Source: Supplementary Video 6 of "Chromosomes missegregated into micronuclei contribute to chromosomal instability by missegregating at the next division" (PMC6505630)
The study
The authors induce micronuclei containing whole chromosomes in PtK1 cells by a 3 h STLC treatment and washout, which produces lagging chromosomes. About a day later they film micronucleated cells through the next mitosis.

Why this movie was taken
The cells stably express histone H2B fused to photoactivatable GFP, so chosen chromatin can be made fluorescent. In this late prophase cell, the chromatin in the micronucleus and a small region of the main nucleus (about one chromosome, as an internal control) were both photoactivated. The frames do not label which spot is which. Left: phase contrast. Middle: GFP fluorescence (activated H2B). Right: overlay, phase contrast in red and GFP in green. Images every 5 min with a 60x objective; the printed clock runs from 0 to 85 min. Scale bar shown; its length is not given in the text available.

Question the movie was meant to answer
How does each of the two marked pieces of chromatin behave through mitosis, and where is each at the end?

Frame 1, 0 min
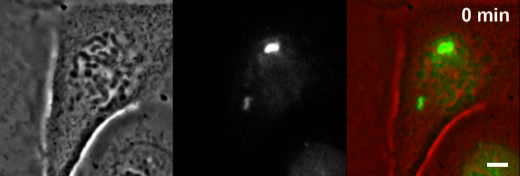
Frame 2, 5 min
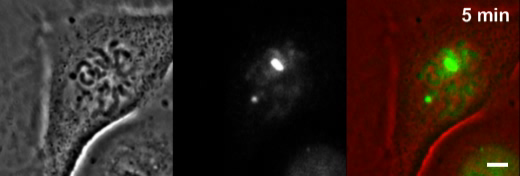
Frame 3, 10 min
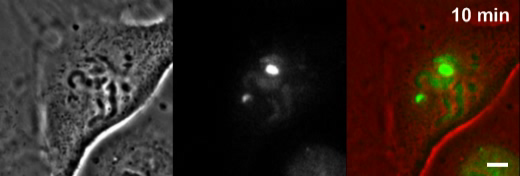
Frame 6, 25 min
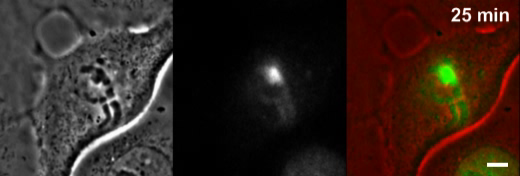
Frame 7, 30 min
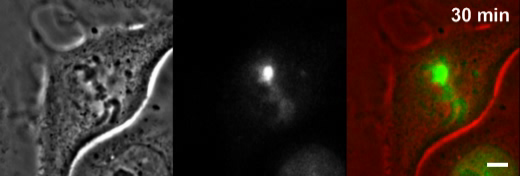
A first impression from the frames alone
A soft H2B patch persists where the micronuclear mark vanished, so it may have gone out of focus and stayed off the plate. Frames: in the 15 min close-up a faint, broad patch lies almost exactly where the sharp dimmer mark was at 10 min. A weaker patch lies slightly further in at 20 min. Neither follows an obvious chromosome arm. Inference: this could be the same chromatin, defocused. If so, the micronuclear chromosome stayed outside the main set for about 10 min more instead of hiding beside the control, and the tracking gap shrinks from 10-45 min to about 20-45 min. The notes did not use this patch and leaned towards a move beside the control, on the basis of a small signal rise there. Established knowledge: widefield defocus spreads a spot without changing its summed signal much. The patch looks faint, so an unmarked arm out of focus is a real alternative.

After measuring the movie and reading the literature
Faint patch is probably ordinary, unmarked chromatin
In this one cell a faint glow does sit where the labelled micronuclear chromosome was last seen, but most measurements give it about a fifth to a half of that chromosome's light, like nearby unlabelled chromosomes, so it is probably not the missing chromosome out of focus.

The test that would decide this, a z-stack of the cell, was not available, so what follows favours one reading without proving it. It concerns one cell and two frames.

The chromatin of the micronucleus was lit up just before mitosis. Its dim spot is compact until 10 min and then vanishes. A faint glow remains: is it the same chromosome, out of focus and away from the metaphase plate?

The glow is seen in both frames, 27-30 grey levels over cytoplasm near 5-6, within about 3 px of the old spot at 15 min, and in the separately scaled overlay. It lies beyond the tip of a dark chromosome arm and shifts with that arm. It has little or no dark body in phase contrast (1% and 11% dark area), so it is probably out of focus.

Defocus should spread light, not remove it. Matched apertures hold 21% and 18% of the 10 min spot, but blurred copies of the real spot show that small apertures understate blur. In a wide arm-masked box, light falls from 9429 to 4933 and then 2214, against 2930-3426 when no glow is present; a conserved blurred spot should have added 4232-5257. Fixed-background fits give 22-58% and 16-50%. Against my reading, at 15 min a fully conserved spot fits nearly as well with a low background, and one free fit returned all the light with background at zero. So the 15 min frame alone does not exclude the first reader; the 20 min frame is harder for that idea.

Unmarked chromosomes explain the glow simply. Of 12 other lumps in these two frames, 8 are at least as bright, and 15 of 37 unmarked lumps across 5-35 min also lack a dark body. At 25 min an arm with unmarked brightness is in focus just inside the place. That the glow belongs to such an arm is inference. The source paper's Fig. 6A warns that, in another cell, a micronuclear chromosome glows without a dark body, so that feature does not discriminate.

Where the marked chromosome went is unknown. Light near the control barely rises at 15 min and rises by about 7000 at 20 min, when the whole cell brightens too. The tracking gap should not be shortened.

Fig. 4A, the only figure of this cell, omits 15 and 20 min. Neither other film opened (0 of 2) could test the point. Had the reading been right, it would add no new biology: misalignment of micronuclear chromosomes is in this paper and, at 77.3% of marked chromatids, in PMC6051344.

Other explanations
(1) Defocused micronuclear chromosome off the plate (first reader): about 18%. For: the four points listed AGAINST above. Against: the conserved fit at 15 min needs a background near 4; box light falls far short; at 20 min the best fit takes 18% of the light and the conserved fit runs to the edge of its range (rms 3.17 against 2.91); 0 lumps from 15 to 35 min reach 4000, so it never refocuses alone.
(2) Part of that chromosome left behind: about 7%. For: 20-50% of the light. Against: unmarked chromatin gives as much.
(3) Residual haze or scatter: about 3%. Against: localised, in both panels.
Where the mark went is not shown. Area above level 90 beside the control grows from 154 to 213 px at 15 min, then 245 and 261, but was already 171 and 200 at 0 and 5 min. Light within 16 px of the control rises only 55963 to 57197 at 15 min, and to 64052 at 20 min, when the rest of the cell also rises (37878 to 41551); 25-38 control pixels are clipped. The lack of a clear rise at 15 min does not favour a move beside the control by then; the 20 min rise weakly does.

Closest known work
Nearest: PMC6051344 (opened, passages): RPE-1 H2B-Dendra2 with photoconverted micronuclei, 55 cells traced; 77.3% of marked chromatids misaligned. Same marking idea and the same outcome as proposed here; different cell, label and induction. PMC6505630 (source, opened): micronuclear chromosomes that never align (Fig. 4C, 4E), and ones that align then lag. PMC6679434 (opened, passages): HeLa micronuclei with or without CENP-B; kinetochore-negative fragments fail to reach the plate. PMC9066052 (abstract only): misaligned chromosomes are ensheathed in endomembranes. Left as new: nothing biological; only the measurement that this patch is not clearly the mark.

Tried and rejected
Free-background Gaussian at 15 min gave all the light (6474) with background at its bound of 0; replaced by fixed-background, box and template fits, but kept as a measurement against my reading. Dark phase at the patch centre (44.6, 45.8) suggested an in-focus body, but it is within granule variation at 15 min (12th percentile; 3rd at 20 min) and no chromosome-like body is seen. Positive control: the real mark added to the 25 min frame gives 6955 unblurred, 3576, 1982, 1297 at blur 4, 6, 8 px. So the small aperture alone cannot exclude strong blur; the last two values overlap the patch, and the wider box is the fairer test. Conservation of cell light cannot settle it: the total drifts between 127710 and 163492. Earlier I quoted unmarked lumps as 749-2073; with the search radius widened the range is 254-2110. Repeated frames excluded.

